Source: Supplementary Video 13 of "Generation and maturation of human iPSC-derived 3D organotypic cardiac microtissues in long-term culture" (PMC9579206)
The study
The authors differentiate human induced pluripotent stem cells towards the heart lineage in a 2D monolayer, dissociate the cells on day 15 and let them aggregate without a scaffold in round-bottom low-attachment wells. They keep these microtissues in long-term culture and study their cell types, structure, metabolism and drug responses.

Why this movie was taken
It belongs to a set (Videos 9-14) from the doxorubicin test. Microtissues more than 50 days old were left untreated or given 0.1 or 1 µg/mL doxorubicin, a chemotherapy drug, and filmed daily for 6 days. Which dose and day this file shows is not certain; by file order it is probably a doxorubicin-group sample. One microtissue is seen in a single panel by transmitted light on a confocal microscope, in greyscale, with no fluorescent marker; dense tissue looks dark. The methods give recordings equivalent to 60 frames per second for 15 s, at 37 °C. No clock is printed. Scale bar 200 µm.

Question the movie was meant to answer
What movement, if any, does the microtissue show during the recording, and what do its shape and edges look like?

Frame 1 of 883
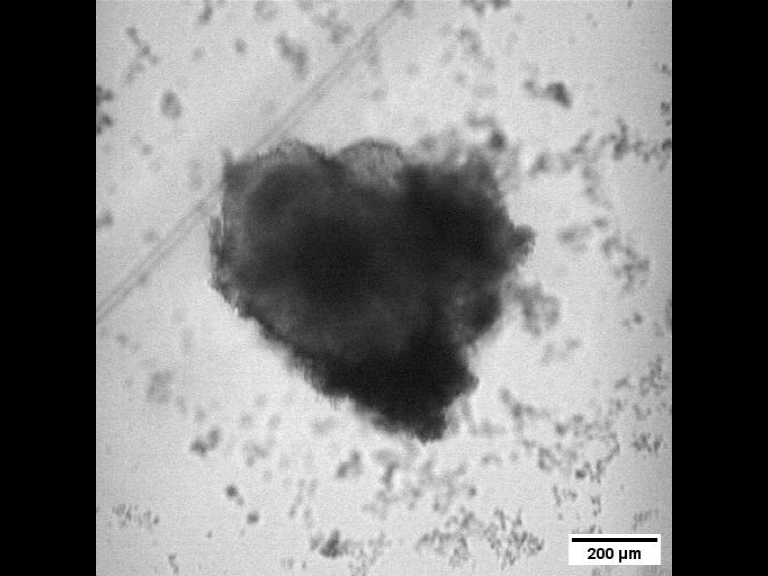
This microtissue is a self-assembled heart-like aggregate, roughly 700-750 µm across, built from iPSC-derived cardiomyocytes, probably with supporting non-muscle cells that cannot be told apart without markers. In cardiac tissue of this kind, spontaneously depolarising myocytes set the rhythm and gap junctions pass the action potential from cell to cell. Calcium then enters and is released from internal stores, and the sarcomeres shorten almost together, so a healthy aggregate twitches as a unit. Doxorubicin is known to poison topoisomerase II, damage DNA and injure mitochondria, which can weaken contraction, disturb rhythm and kill myocytes. The recording tests whether this tissue still contracts and holds together.

The tissue remains one cohesive body, but its outline is lobed and tapered rather than rounded, with a ragged border. Paler, thinner bulges sit in and beside the notch between its two upper lobes, and small clumps cling to its flank. Many similar clumps lie around it, probably shed cells and debris, which would fit surface cell loss; whether the drug caused it cannot be judged without dose, day or an earlier view. The dark interior shows that the tissue is thick and dense, not whether its cells are alive. Beating cannot be judged from one frame.

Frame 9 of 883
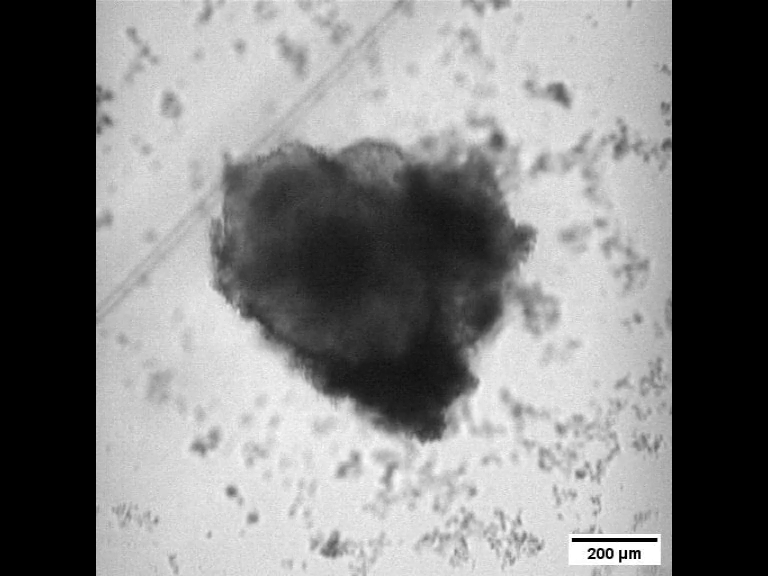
The microtissue is in the middle of an active movement, very probably a twitch of its muscle: its margins shift by 3-5 µm while the clumps lying free around it stay put to within about 0.3 µm, so the motion arises in the tissue rather than from stage drift. The outer margin of the broad, paler upper lobe and the flank below it slide 3-4 µm toward the tapered end. On the opposite side, the attached clump swings about 5 µm outward and away from the tapered end. The tapered tip itself drifts nearly 2 µm back toward the broad lobe's side. The dense lobe edge beside the pale bulge moves only about 1 µm. The dark interior also gets paler, but so does the empty background, so that is a change in illumination and not in the tissue.

If the nominal 60 frames per second applies, this took about 0.13 s, a time that fits one phase of a cardiomyocyte twitch, when calcium either drives sarcomere shortening or is being cleared. The resting shape is unknown, so contraction and relaxation cannot yet be separated. Opposite sides moving in different directions suggests turning or shearing more than even shrinkage. A return and repetition would be needed to call this a beat, and it says nothing yet about drug injury.

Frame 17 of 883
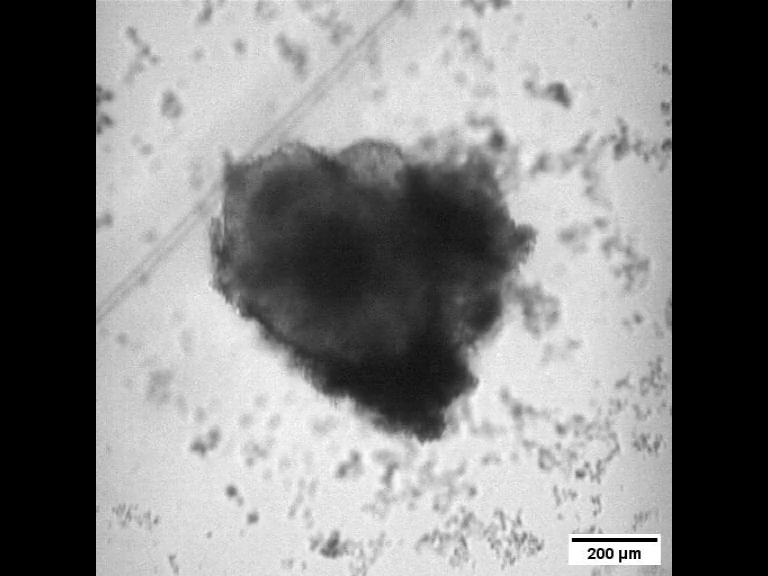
The twitch reaches its greatest extent and begins to reverse, as it would if muscle tension peaked and started to fall. The attached clump and the flank below the broad lobe go slightly further until about the middle of the interval, then turn back by 1-2 µm. The outer corner and margin of the broad lobe hold out longer and have eased back only 1-2 µm by the end. The tapered tip, which was already returning, has stopped. The dense lobe edge beside the pale bulge hardly moves.

At the nominal frame rate, the whole displacement from frame 1 has lasted roughly a quarter of a second, a plausible time for a cardiomyocyte to be shortened. In heart muscle, relengthening follows when SERCA and the sodium-calcium exchanger clear calcium and cross-bridges detach, letting elastic tissue recoil. Which direction is contraction is still unproven from so short a stretch.

The margins do not turn back together: the tip is first, the clump and flank follow, and the broad lobe is last. That could mean that regions relax at different times, or that one contracting patch tips the whole body and each margin shows a different part of that motion. The reversal strengthens the case for active muscle, but one excursion does not establish a rhythm or a drug effect.

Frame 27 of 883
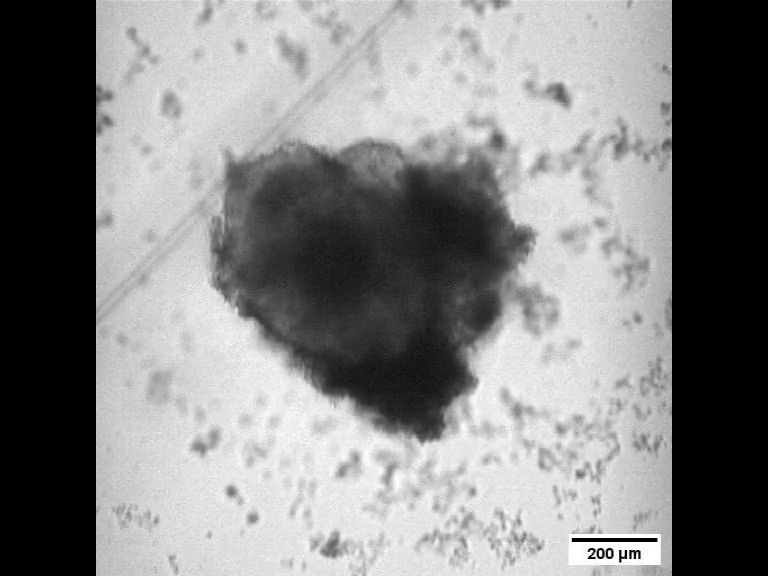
The microtissue now relaxes almost completely. The outer corner of the broad upper lobe travels back about 6 µm, the flank below it about 4 µm and the attached clump about 2 µm, and by the end all lie within roughly 1 µm of where they then rest. Most of this return takes place in the first half of the interval, and the rest is a slow tail.

At the nominal frame rate the return takes about 0.17 s. In other hiPSC-cardiomyocyte clusters the relaxation phase lasts roughly 0.14-0.24 s (PMC10643565), so this speed fits heart muscle letting go as calcium is pumped back into stores and out of the cell. The slowing tail probably reflects the last calcium clearance and elastic recoil of the surrounding tissue, though neither is measured here.

This makes the displaced shape the likely contracted one and the present shape the likely resting one. The dense lobe edge and the pale bulge return by only about 1 µm, so they seem to be carried along more than to pull, though the cell type of the bulge is unknown. Whether another twitch follows cannot yet be said.

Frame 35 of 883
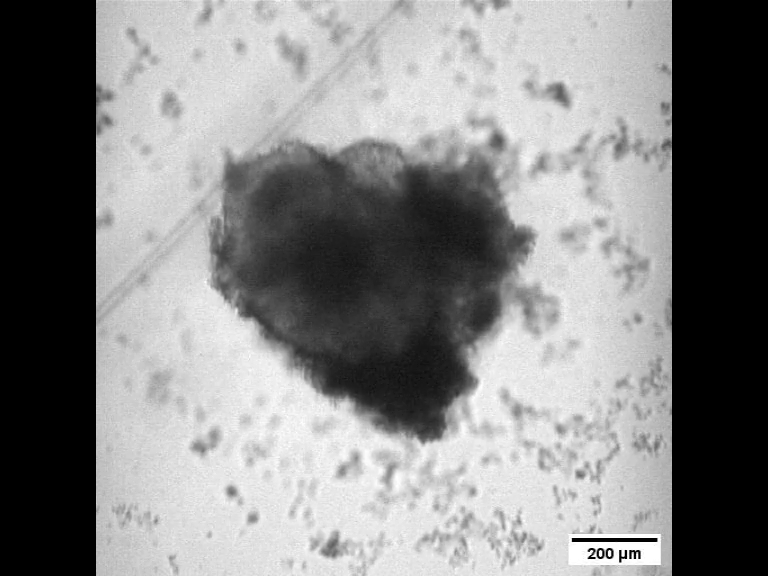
The microtissue rests and then starts a second twitch. For most of the interval its margins lie still, a short diastolic pause in which cytosolic calcium would be low and pacemaking myocytes would drift toward threshold. In the last two frames or so the muscle fires again: the outer corner of the broad upper lobe jumps about 3 µm outward, its side margin moves nearly as far, the tapered tip shifts about 2 µm toward the clump-bearing side and the attached clump is drawn about 1.5 µm inward. The free clumps around the tissue do not move.

A jump of this size within about 0.03 s, out of a quiet baseline, is what calcium release and sarcomere shortening would give, and it is clearly faster than the return seen before. That asymmetry, fast away and slower back, supports reading the displaced shape as contraction. The tissue is again close to the position it had in frame 1, so one cycle takes about 34 frames, or 0.57 s at the nominal rate. Two twitches suggest a rhythm but do not prove one.

The start is nearly simultaneous on opposite sides of the aggregate, as expected if gap junctions couple them, although one body tipping as a whole would look similar. The border sheds no visible cells.

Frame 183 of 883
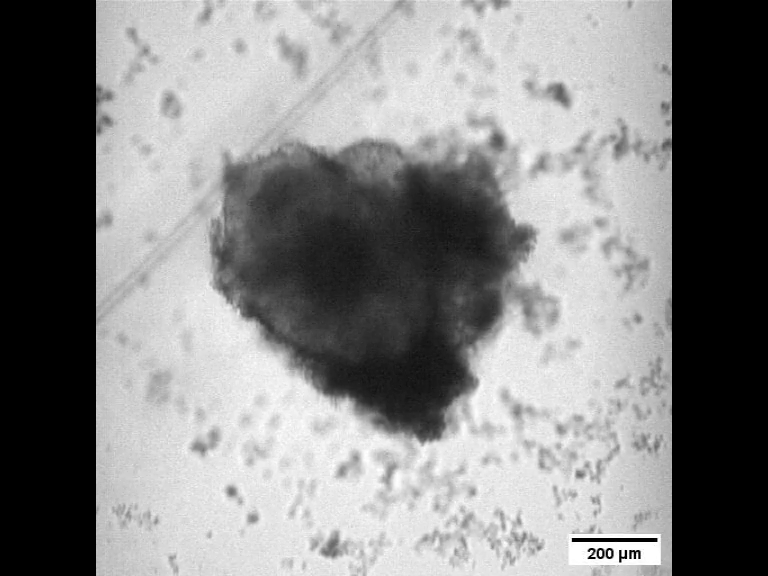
The microtissue now has an established beat. After completing the twitch under way at frame 35, its muscle fires four more times, every 34-36 frames, and each time the outer corner of the broad upper lobe swings out by about 8 µm and comes back. The present frame catches a beat close to its peak, 12 frames after it began, with the side margin of that lobe and the flank below displaced about 6 µm toward the tapered end and the attached clump swung about 4 µm the other way. At the nominal rate the period is 0.57 s, about 105 beats per minute. That is brisk, but other hiPSC-cardiomyocyte clusters have been reported from about 20 to 94 per minute at baseline (PMC10643565).

Such even repetition favours spontaneous pacemaking with cyclic calcium release and clearance over passive settling. The outer border and flank clump take part clearly, so the beat is not confined to the interior, where the tissue is too dark to follow well. The pale bulge moves only about 2 µm.

The outline changes position more than size, so the twitch looks like a twist or shear of the aggregate. The shape persists without visible shedding over about 2.5 s. The tissue retains contractile function, and nothing here can be attributed to doxorubicin.

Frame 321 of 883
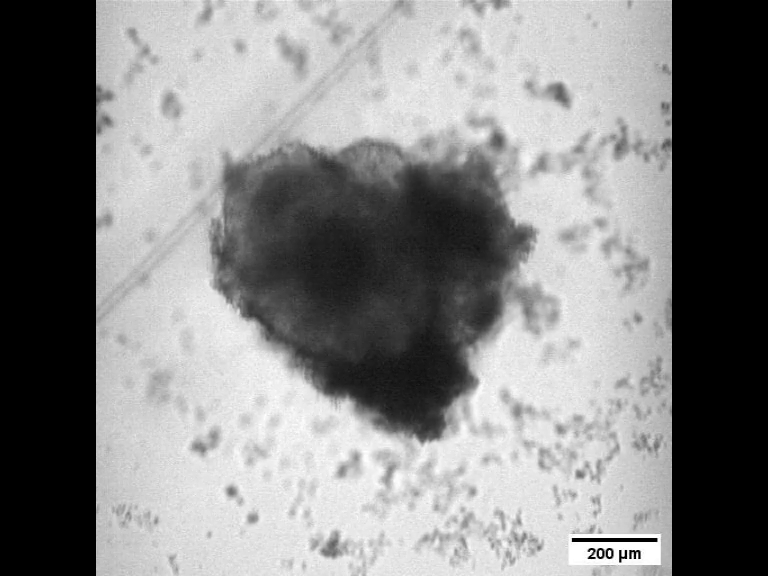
The microtissue keeps beating at the same pace and strength. Four new beats begin in this 2.3 s interval, again 34-36 frames apart, and the present frame shows the latest one near its peak, with the outer corner of the broad upper lobe about 8 µm off its resting place and the attached clump about 4 µm off.

Each beat has the same two steps. Within about 0.07 s the corner of the broad lobe jumps outward, the tapered tip slides 3 µm sideways and the clump is pulled slightly inward. Over the next 0.1-0.15 s the flank below the broad lobe slides toward the tip while the clump reverses and swings outward, and the tip is already going back. Regions may shorten in sequence, or one strong region may turn the body and the rest may follow.

All margins start moving within roughly 0.03 s of each other. In other hiPSC-cardiomyocyte sheets the impulse travels at about 0.2 m/s (PMC7511828), which would cross this tissue in about 4 ms, less than one frame. So the near-simultaneous start fits electrical coupling, but a wave could not be resolved here. The tissue returns fully to rest between beats, with no contracture and no visible shedding.

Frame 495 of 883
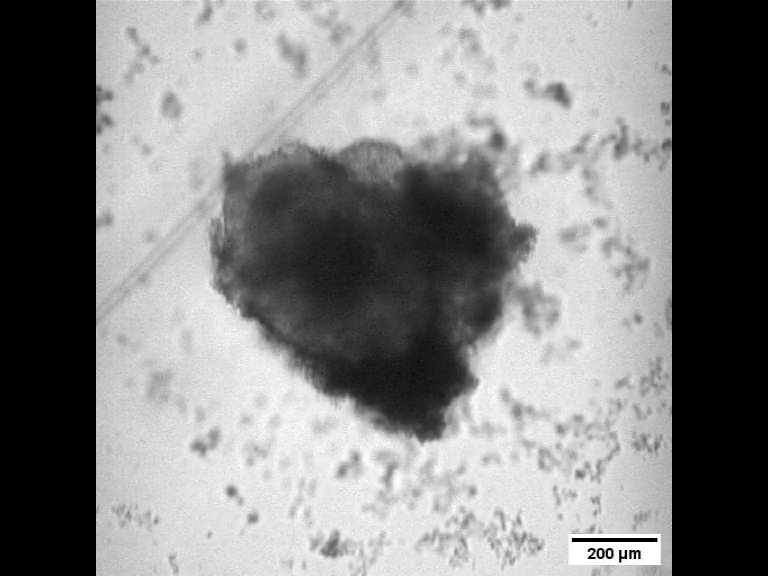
The microtissue's beat continues without fading or strengthening. Five new beats begin in this 2.9 s interval at the same spacing, each moving the outer corner of the broad upper lobe by about 8 µm. The present frame falls late in a contraction, 14 frames after it began: the broad lobe's margin and the flank below are still fully displaced and the attached clump is still swung outward, while the tapered tip is already back at rest.

Steady size and timing mean that the working myocytes keep enough ATP for cross-bridge cycling and for pumping calcium back into stores on every beat. Which layer pulls is unknown, because transmitted light sums the whole depth and the dense interior offers little texture to follow. In other thick, unvascularised tissues oxygen reaches only the outer few hundred micrometres at most, so a poorly supplied core may add passive bulk here; that is a guess.

The lobed outline, pale bulge and ragged edge persist without visible shedding. The outlined area hardly changes during a beat, so the tissue twists or shears in this view, and any thickening along the line of sight would be missed. The modest motion could reflect geometry, drug injury, age or non-muscle tissue, and this recording alone cannot separate them.

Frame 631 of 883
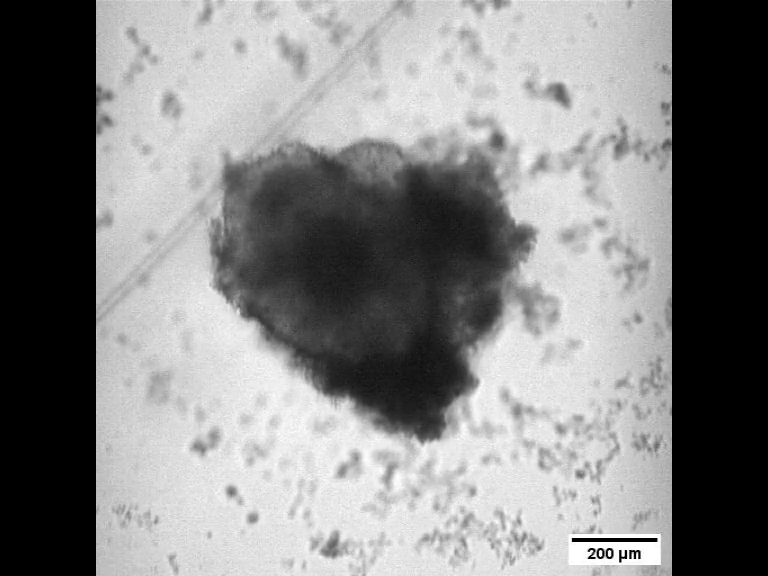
The microtissue goes on beating with unchanged rhythm. Four more beats begin in this 2.3 s interval, and the present frame shows the last of them close to its peak, with the outer corner of the broad upper lobe about 8 µm, the flank below it about 5.5 µm and the attached clump about 4 µm from their resting places. The start and end frames look alike because both happen to fall in the contracted phase, not because the tissue is at rest.

Between beats the margins come back to the same resting positions each time, with a pause of about 0.13 s or slightly more. That argues against a sustained contracture and against a lasting build-up of tension, which failed calcium removal or ATP loss could cause in heart muscle. The pause is short, so at this rate the tissue has little diastolic reserve, but relaxation is complete enough to see.

The pale bulge shifts by only about 2 µm and the ragged border shows no visible shedding. Doxorubicin injury generally develops over hours to days, so stability across about 10 s neither supports nor excludes it.

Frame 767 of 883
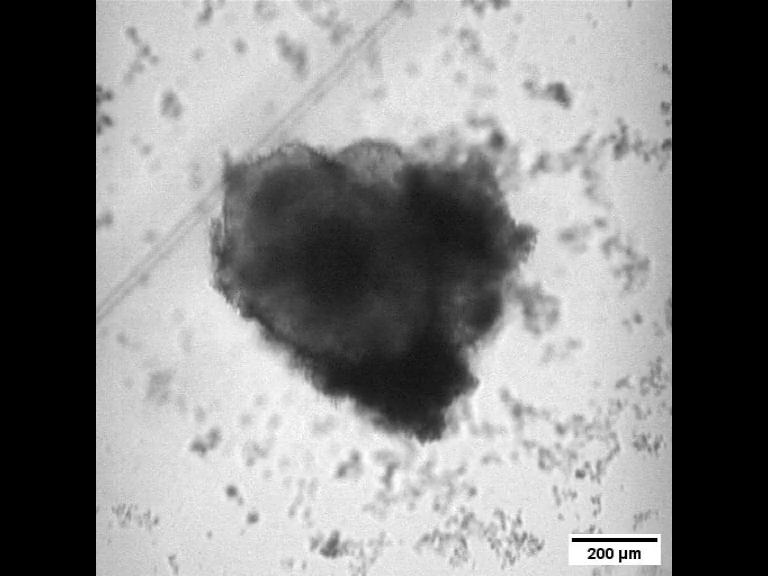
The microtissue still beats evenly. Four more beats begin in this interval, 34-36 frames apart, and the present frame catches the newest one near its peak, 12 frames after it began, with the outer corner of the broad upper lobe again about 8 µm off rest. There is no skipped, extra or visibly weaker beat, so nothing points to an arrhythmia in this stretch.

The same margins move in the same order each time. The broad lobe and the flank below it make the largest excursion, the attached clump a medium one, the tapered tip a brief early one and the pale bulge almost none. So fixed a pattern suggests that the impulse starts from the same place, or at least that the same muscle pulls against the same passive parts, on every beat. Where that pacemaker lies cannot be told from motion.

About 13 s into the recording, the tissue shows neither a strong inward shortening of the whole body nor any progressive collapse, lasting shortening or shedding. Muscle concentrated in or near the broad lobe would fit the uneven motion, but so would a more even contraction in a body held or tilted on one side.

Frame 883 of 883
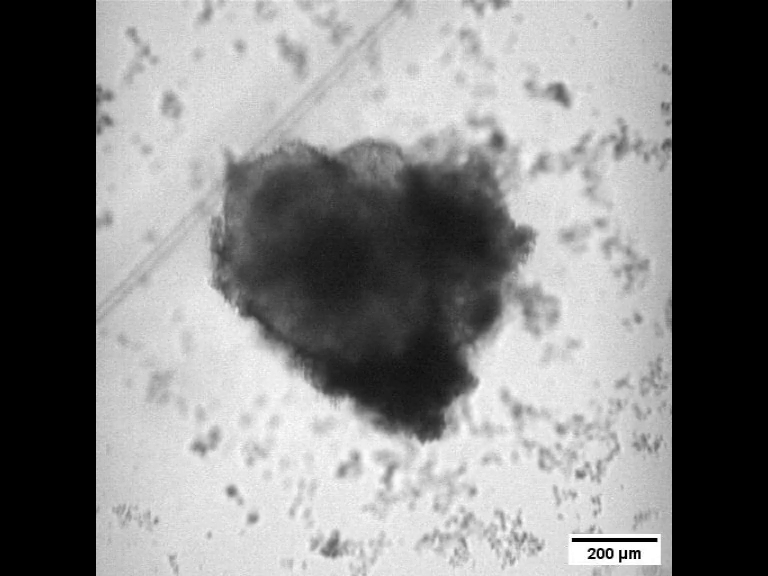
The microtissue ends the recording still beating. Three last beats begin in this interval, and the present frame, 26 frames after the latest onset, catches the tissue in the tail of relaxation, with the outer corner of the broad upper lobe within about 1.5 µm of its resting place and the attached clump and tapered tip back within 0.5 µm.

Over about 15 s at the nominal rate it makes 26 beats, counting the one already under way in frame 1. They keep a period of 0.57 s, about 105 per minute, with almost no variation, and the same excursion of about 8 µm at the broad lobe from start to end. Regular pacemaking, calcium cycling and relaxation are therefore intact in the muscle that drives this motion, although calcium itself is not imaged.

I see no strong inward shortening of the whole outline, no sustained contracture and no shedding. Patchy muscle pulling against passive tissue would fit, as would a twisting contraction seen from one side. In monolayers of hiPSC-cardiomyocytes, repeated exposure to 156 nM doxorubicin lowered beat amplitude and made the rhythm irregular (PMC5065579). The even rhythm here does not look like that, but judging a drug effect would require the dose, the day and this microtissue's movement before treatment.

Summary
This microtissue beats regularly throughout, and the motion involves most of its border, though very unevenly. In cardiac tissue, pacemaking myocytes trigger calcium release and sarcomere shortening, then relax as calcium is cleared; those steps are inferred here. The period is 34.4 frames, which at the nominal 60 frames per second is 0.57 s, about 105 per minute, or 26 beats in 14.7 s, with intervals varying by under 2% and no fading or pauses. In each beat the outer corner of the broad upper lobe jumps outward within about 0.07 s, stays about 8 µm off until nearly 0.3 s, returns by about 0.43 s and then rests. The fast departure from a still baseline and the slower return make the displaced state, darker along that lobe's margin, very probably contraction. Frames 183 to 767 in the notes fall near peak contraction, frames 1 and 35 at its start, frames 27 and 883 near rest. The tissue stays cohesive, with no visible shedding or contracture.

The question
Largely answered. The microtissue beats. The side margin and flank of the broad lobe move about 6 µm toward the tapered end, the attached clump about 4 µm the other way, the tapered tip about 3 µm early and briefly, and the pale bulge about 2 µm, while free clumps stay within about 0.3 µm. The projected area changes by 0.4% or less, so the twitch looks like a twist or shear, with no strong inward shortening of the whole outline. The shape is lobed and tapered, about 740 by 680 µm, with a ragged border. Image grain is new in every cycle, which argues against a short clip repeated to fill 15 s. Dose and drug effect cannot be determined.

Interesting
First, the beat has two steps: the broad lobe and tip jump first, then the flank slides while the clump reverses and the tip goes back. I am confident of the order, not its cause. Regions may shorten in turn, or one region may tip the whole body. In other hiPSC-cardiomyocyte clusters, motion measured in one plane depends on orientation and depth (PMC10643565). Calcium imaging together with motion from two angles would separate these.

Second, the broad lobe's margin moves about four times as far as the pale bulge. Muscle may be patchy, or the bulge and dense parts stiff and passive. The difference is clear, the explanation is a guess. Voltage or calcium mapping, then staining for troponin T, connexin 43, fibroblasts and collagen, would test it.

Third, the border is more ragged than in most other microtissues of this set, yet the rhythm is even and its rate lies within the range of the others, about 78-123 per minute. Their tracked margins move by up to about 8-17 µm, so this one is at the low end. Surviving muscle could outlast surface damage, but loose clumps also lie around the other microtissues, so their origin is uncertain. Viability and caspase staining, with daily imaging against untreated controls, would test it.

